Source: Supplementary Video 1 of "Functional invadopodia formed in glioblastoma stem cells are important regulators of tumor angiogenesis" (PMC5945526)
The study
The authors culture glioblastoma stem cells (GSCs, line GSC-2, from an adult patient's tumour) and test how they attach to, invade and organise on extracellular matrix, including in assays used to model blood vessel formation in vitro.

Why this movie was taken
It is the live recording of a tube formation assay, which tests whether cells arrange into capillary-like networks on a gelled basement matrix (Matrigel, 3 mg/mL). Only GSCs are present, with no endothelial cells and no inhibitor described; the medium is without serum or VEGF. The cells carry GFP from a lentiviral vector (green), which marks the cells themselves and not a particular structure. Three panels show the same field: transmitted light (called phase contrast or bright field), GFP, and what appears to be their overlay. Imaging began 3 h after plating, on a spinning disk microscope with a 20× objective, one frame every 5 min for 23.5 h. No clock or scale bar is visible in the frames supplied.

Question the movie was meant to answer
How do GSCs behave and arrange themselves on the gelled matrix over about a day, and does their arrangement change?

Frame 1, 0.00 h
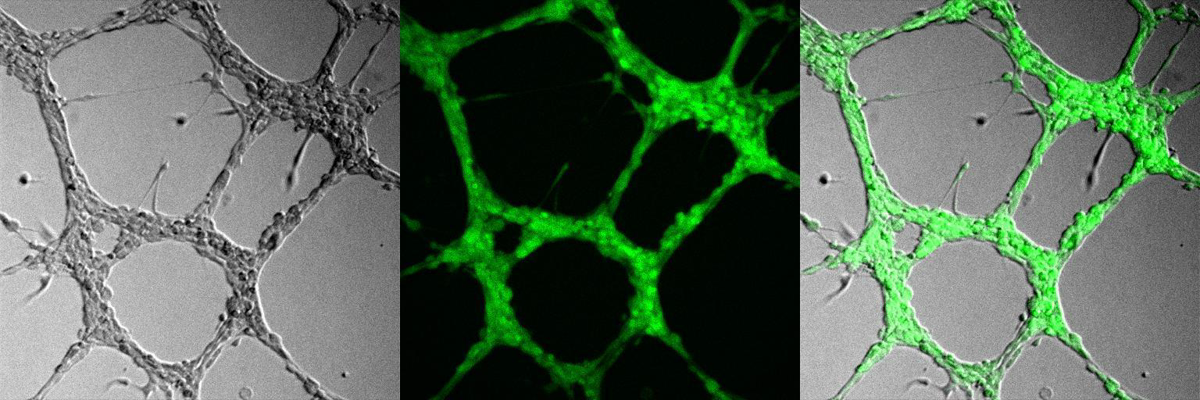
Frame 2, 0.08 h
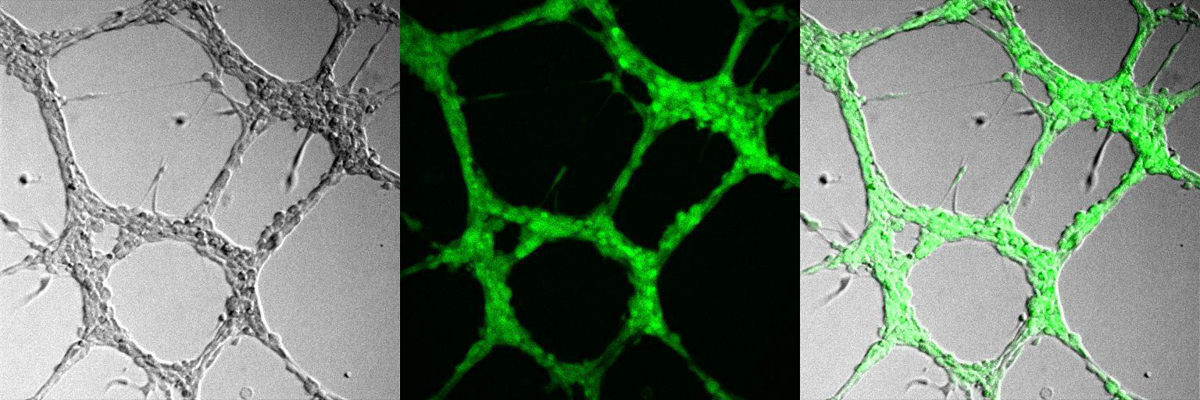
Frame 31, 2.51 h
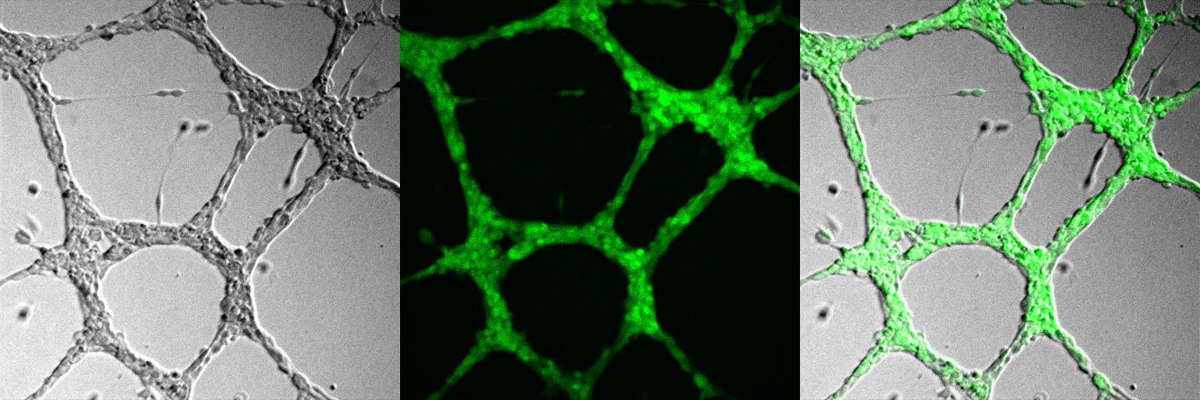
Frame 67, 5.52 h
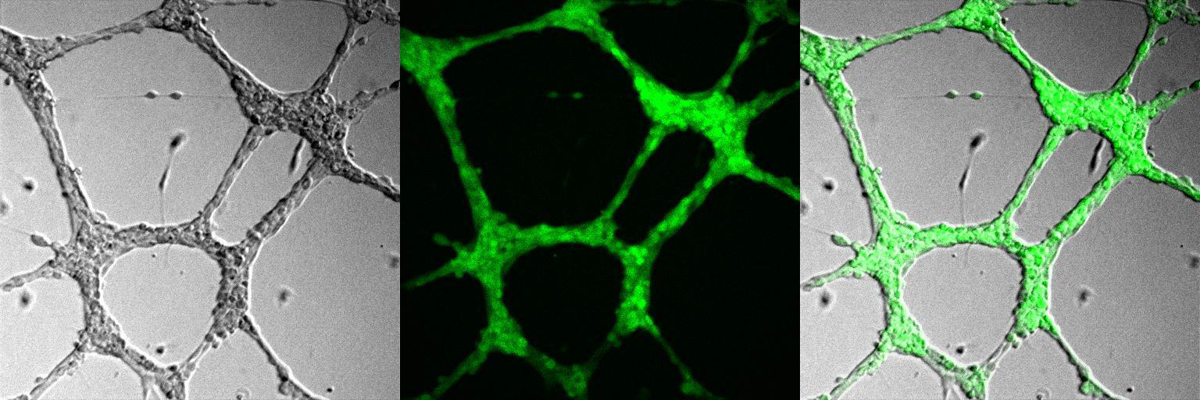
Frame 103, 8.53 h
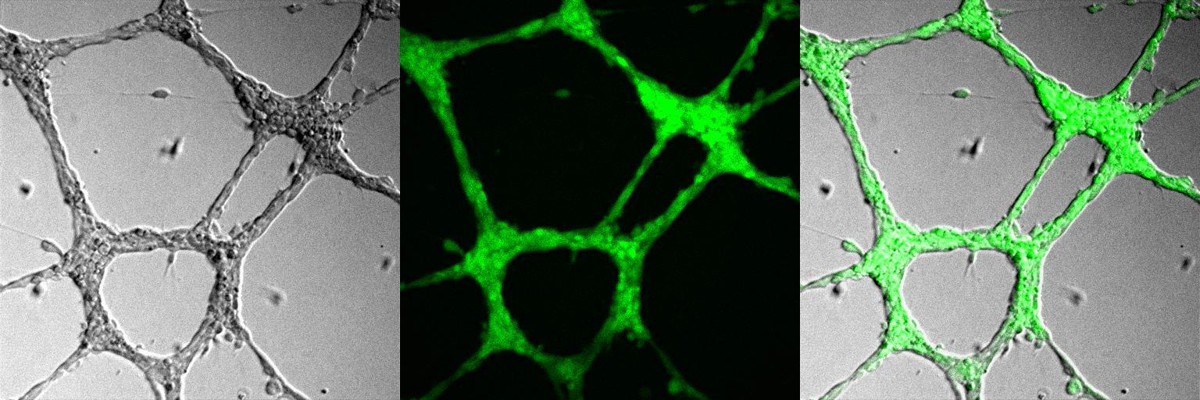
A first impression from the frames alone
Cord merger has three phases: slow approach, rapid zippering from the lower junction, then a stall near the node. Seen: the gap narrows for about 10 h with only transient bridging, then cells bridge from the lower corner and most of the length fuses between about 10.5 and 14 h. The remaining pocket closes much more slowly. Inference: this suggests a threshold separation at which cells on facing cords can adhere, followed by resistance from the widening angle or tension at the node. The failed side bridge at 6.5-8 h fits a threshold.

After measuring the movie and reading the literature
Two glioblastoma cell cords merge, slowly then fast
In one recorded merger, two neighbouring cords of glioblastoma stem cells drifted together for about ten hours and then closed from one end in about three, while the last pocket kept narrowing even though its lower edge had almost stopped advancing.

This rests on one complete merger, without replicates or perturbation; cause is untested. Two nearly parallel cords of glioblastoma stem cells join over a day. The first reader saw slow approach, rapid zippering and a stall, and inferred a critical separation and resistance at the large node.

Slow-then-fast is real. The middle of the gap narrows at about 3 px/h until 9.7 h, then at about 11 px/h. All 11 of 11 lower stations at least double their rate, whichever fit start is used. Bright field shows the same change about 1.4 h earlier. The junction is nearly fixed for 11 h, then runs about 70 px in two hours.

The third phase is half real. The junction almost stops near 14 h, but the GFP pocket keeps narrowing, its largest inscribed circle shrinking near-linearly at 4 px/h (r2 0.99). Bright field is less regular and may slow late. The other cord pair on this node closes beside the node first (1 of 1), although one of its cords also fades. Node resistance is therefore not supported, though not tested directly.

A critical separation cannot be decided. Against it, 3 of 3 stations nearest the node pass 32 px without doubling their rate, and the other pair lingers at about 30 px. For it, most other stations break at 32-39 px and both small holes close faster than the wide gap did. My first estimate that onsets share a time rather than a width failed a second fitting method.

The cords themselves move: the left outer edge at least doubles its speed at 7 of 9 stations and the right speeds up less at 8 of 9, with little thickness change before contact. The break occurs while the junction is 22-73 px away (11 of 11). I infer contraction and coupling by cells in the lower corner. Opening angle did not predict junction speed (n=12), and no consistent direction of spread was found. The 'failed' bridge did not clearly fail; its cell joined the right cord.

Fig. 5B of the source shows this merger in stills, without describing it. Figs 6-8 and Supplementary Figs 3-4 add no kinetics. Branch merging and lacuna closure are known in HUVEC networks (PMC12074657), and running-then-stopping zippers in axons (PMC5478281). What remains new is one measured width profile in tumour-cell cords: a modest new case of known behaviour. Many mergers, with cords cut before and after corner contact, would decide.

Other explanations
Critical separation (first reader): about 25%, raised after a check. For: lower breaks fall at 20-40 px, mostly 32-39 (width CV 0.11-0.17, no clearly worse than time CV 0.08-0.15); stations 115-125 also break at 32-45 px; both of 2 small holes (23 and 17 px) close at 5.2 and 8.6 px/h, faster than the main gap before its break. Against: 3 of 3 stations nearest the node (130-140) pass 32 px without doubling their rate, and the other pair stays at a vertical gap of about 29-31 px (oblique, so true separation is smaller) from 8.5 to 13 h. My earlier argument that onsets cluster in time but not width does not survive the second fitting method. Not excluded; width and time cannot be separated in one merger.
Tension or resistance at the large node: about 10%. For: junction stalls there, and bright field hints at late slowing. Against: no late GFP slowing, and the other pair closes first beside the same node (about 19 h at x=345, still open at x=365 at 22 h). That right-hand cord also thins and fades, so it is an imperfect comparison.
Infilling by individual cells without cord movement: about 10%. For: flat cells fill the corner. Against as sole cause: outer edges move.
Constant-rate closure: rejected for stations 60-110 (predicted 16-23 h, observed 10.9-13.1 h).
Artefact of threshold, focus or drift: about 5%; two channels agree on acceleration but differ by 1.4 h.

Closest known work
Nearest: PMC12074657 (passages opened). HUVEC networks on Matrigel over 24 h; small lacunae close and existing branches merge, lacuna number falling linearly. Same: coarsening by branch merging and hole closure. Left as new: tumour-cell cords, and a width profile along one merger.
PMC5478281 (passages opened). Axon shafts zipper by adhesion against tension, at roughly constant speed with an abrupt stop in about two thirds of 17 events; triangular loops collapse. Same: a junction that runs, then stops. Differs: axons, faster, tension measured; its angle law was not found here.
PMC6834294 (passages opened). Matrigel patterning by multicellular contractility; holes grow and merge, thin clusters break. Differs: opposite fate for holes, no cord fusion.
PMC6627137, PMC9177864: search openings only, glioblastoma tube formation; nothing on merger kinetics in what was shown.

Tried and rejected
Constant rate for the whole gap: fails at stations 60-110. Time-clustered onset (9.8-10.7 h at stations 70-110 and 60, widths 15-31 px): not robust, since segmented fits give 5.9-10.4 h and 20-40 px; dropped. Travelling front: not consistent. Opening-angle law: no relation, n=12, noisy in the rounded pocket. Lower-ring tracking: leaks, not used. First small-hole seed latched onto the wrong region, corrected. Dark-spot drift estimate unreliable. Strictly steady small-hole closure: 1 of 2 speeds up (4.7 to 7.9 px/h), 1 of 2 slows (9.0 to 6.6). No conversion to micrometres: no bar in the movie, and Fig. 5B's bar implies implausibly small cells by rough reading.

